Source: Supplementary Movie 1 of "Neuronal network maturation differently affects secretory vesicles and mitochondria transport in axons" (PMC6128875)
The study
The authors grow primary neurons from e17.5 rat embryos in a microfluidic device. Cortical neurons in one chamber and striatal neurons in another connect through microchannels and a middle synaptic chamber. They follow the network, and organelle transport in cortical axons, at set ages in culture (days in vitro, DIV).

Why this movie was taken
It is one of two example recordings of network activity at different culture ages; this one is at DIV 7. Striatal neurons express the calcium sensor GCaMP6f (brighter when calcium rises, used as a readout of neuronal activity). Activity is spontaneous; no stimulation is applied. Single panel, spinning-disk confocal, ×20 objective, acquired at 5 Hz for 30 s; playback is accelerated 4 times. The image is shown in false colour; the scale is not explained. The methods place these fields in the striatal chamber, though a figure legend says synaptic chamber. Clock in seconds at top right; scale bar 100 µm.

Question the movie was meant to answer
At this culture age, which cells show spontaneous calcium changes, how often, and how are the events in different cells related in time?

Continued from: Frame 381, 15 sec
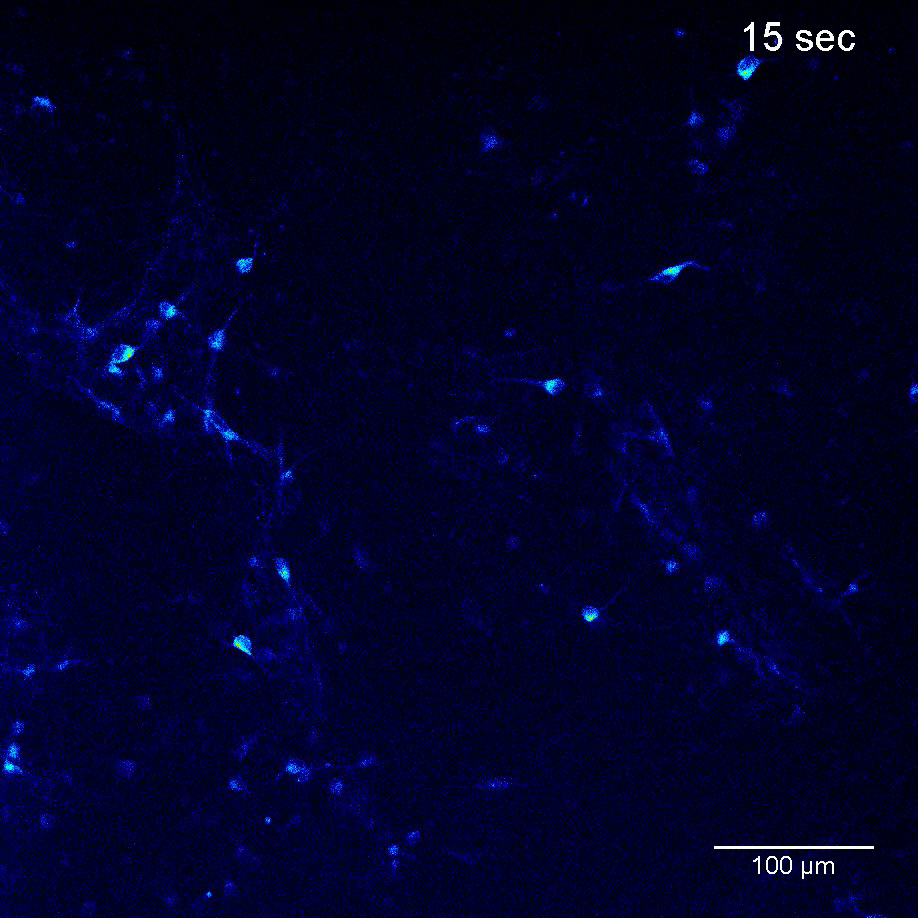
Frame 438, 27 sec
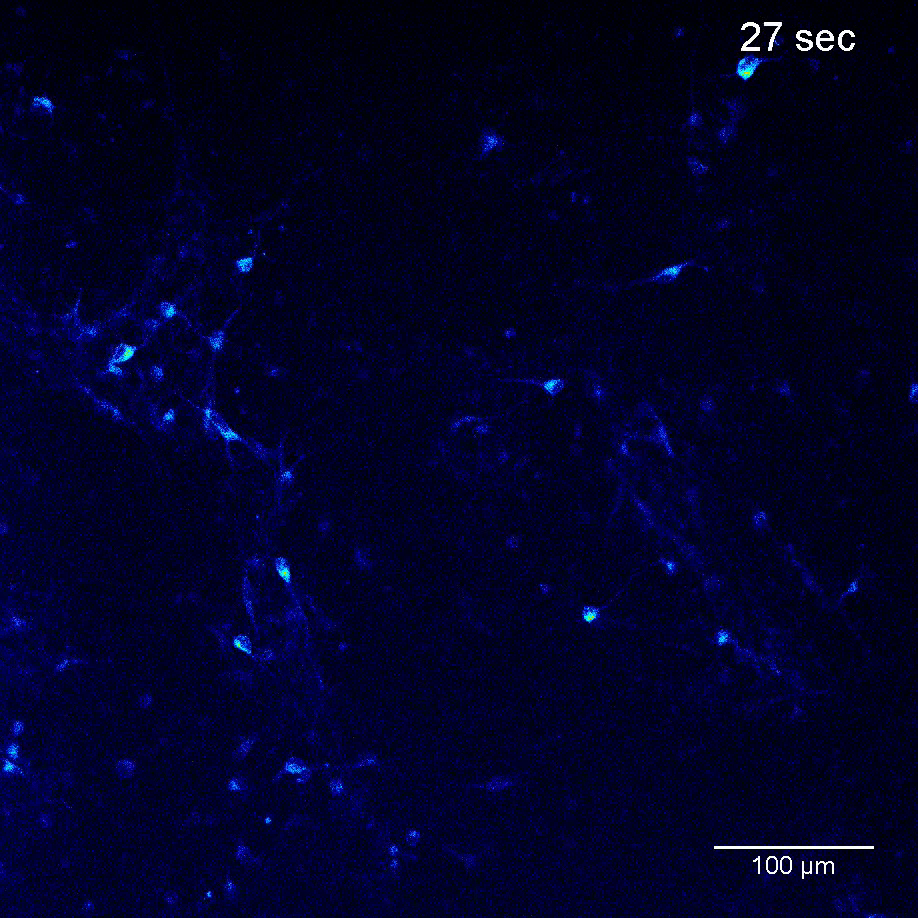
The right-edge striatal neuron fires the second burst already timed between 17 and 19 sec, and calcium rises and falls at very different speeds. Its soma is near resting level at 17 sec and strongly bright by 19 sec, then takes until about 25 to 27 sec to return, consistent with a large burst load cleared slowly by pumps and exchangers. Its fine branches and the rounded body are mostly recovered by 21 to 23 sec.

The process beyond that body looks much the same before and after this burst. Its abrupt rise near 5 sec did not repeat, which weakens the delayed neighbouring response I suggested for the first one. The nearby round soma, already raised before this burst, and the chain cells show no sharp response.

The lower-chain neuron bursts near 16, 17, 20, 22.8 and 23.8 sec and its soma is low at 27 sec. At the left edge, the second cell of the small pair fires its third slow event from about 22 to 25 sec. The spindle-shaped neuron is still raised at 21 sec, then subsides. As replay, these events are not counted again.

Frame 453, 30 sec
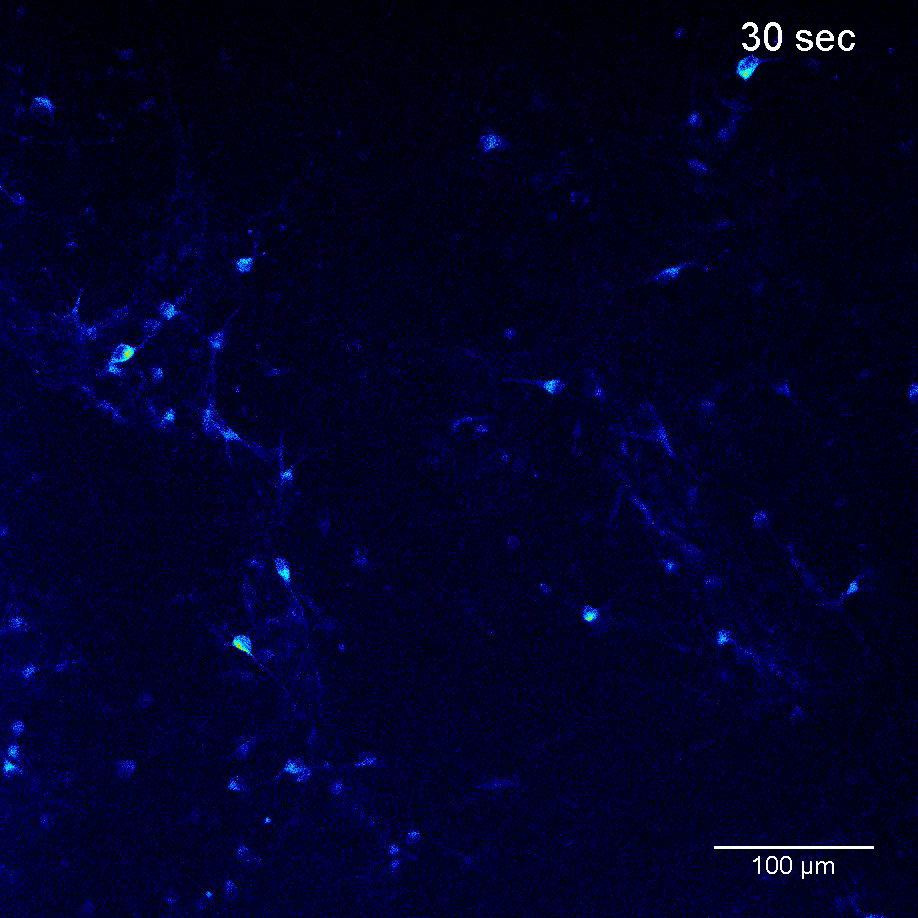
The lower-chain neuron fires the doublet already timed at 27.4 and 29 sec, and its soma reaches a higher GCaMP6f signal on the second burst than on the first. The long neurite has nearly lost its signal by 28 sec while the soma is only partly recovered, so new calcium probably adds to what the cell body has not yet cleared. A second train with more spikes could give the same difference. The tapered soma above it again does not follow, and the bright upper-cluster cell rises only slightly near the second burst.

Near the left edge, one cell of the small pair, barely visible at 27 sec, becomes clear by 28 sec and stays so to 30 sec, while its partner is fainter at the end. This is its fourth event, after those peaking near 5, 15 and 23 sec, all with a similar rise over about a second, so it is a genuine calcium event and not focus drift. The right-edge neuron rises weakly from about 28 sec, too far away and too ordinary in timing to imply coupling. As replay, the doublet is not counted again.

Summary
Striatal neurons at DIV 7 form a physically linked but mostly uncoordinated network. When a neuron spikes, calcium enters through voltage-gated channels and probably NMDA receptors. GCaMP6f reports the rise, and the signal fades as pumps and exchangers clear the calcium.

The lower-chain neuron is the most active, with about 14 rises at intervals of about 0.6 to 3.6 sec, and its high signal at 0 sec probably remains from an earlier burst. An outlying neuron beyond the upper cluster and the round soma beyond the spindle-shaped neuron each fire about ten times. Of the small left-edge pair, one cell brightens about seven times and the other fires four slow events. The bipolar neuron near the right edge bursts at about 2 and 18 sec and weakly at 28 sec. At least a dozen neurons change clearly, including the spindle-shaped and mid-field cells; most labelled somata show no clear transient.

Many baselines also drift slowly, in both directions, and focus change could explain part of that. It cannot explain the sharp rises in single cells. Later passes replay the same 30 seconds.

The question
The movie answers this largely. Active cells range from one event to about 14 in 30 seconds. Their events are not synchronous: at most 7 of 32 candidate active sites rise within about the same half second, no more than expected when their timings are shuffled, and the median correlation between pairs is near zero. Most lower-chain bursts have no bipolar counterpart.

The companion movie at DIV 14 looks quite different. There, about three quarters of bright sites rise together near 8.6 and 19.8 sec. The two movies fit a network that becomes synchronous as synapses mature, although they are single examples. In other microfluidic work, cortically connected striatal neurons fired synchronously by DIV 19 (PMC6265304). Thirty seconds cannot exclude rare network bursts at DIV 7, and single spikes may be missed.

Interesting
The lower-chain neuron's neurite loses half its signal in about half a second, while its soma takes 1 to 1.6 sec and summates closely spaced bursts. Faster clearance from a thin process is likely, but its weak signal also reaches noise sooner. Ratiometric imaging at higher speed, with exchangers or pumps blocked, would test this.

Neurons fire with quite different rhythms beside quiet neighbours. They could be intrinsically excitable, receive private cortical input, or include interneurons. GABA still depolarises many striatal neurons in culture at about 7 DIV (PMC4526800), and slow calcium events in striatal slices can persist without action potentials (PMC3893197). I am confident of the contrast but not its cause. Tetrodotoxin, then glutamate and GABA receptor blockers during patch recording, would separate these.

The bipolar neuron's rounded body, and an isolated spot about 90 µm away, light up with its soma in both main bursts. The body may be a swollen process or a tightly coupled second cell. One cell is moderately likelier. Dye filling, nuclear staining and gap-junction blockers would decide.

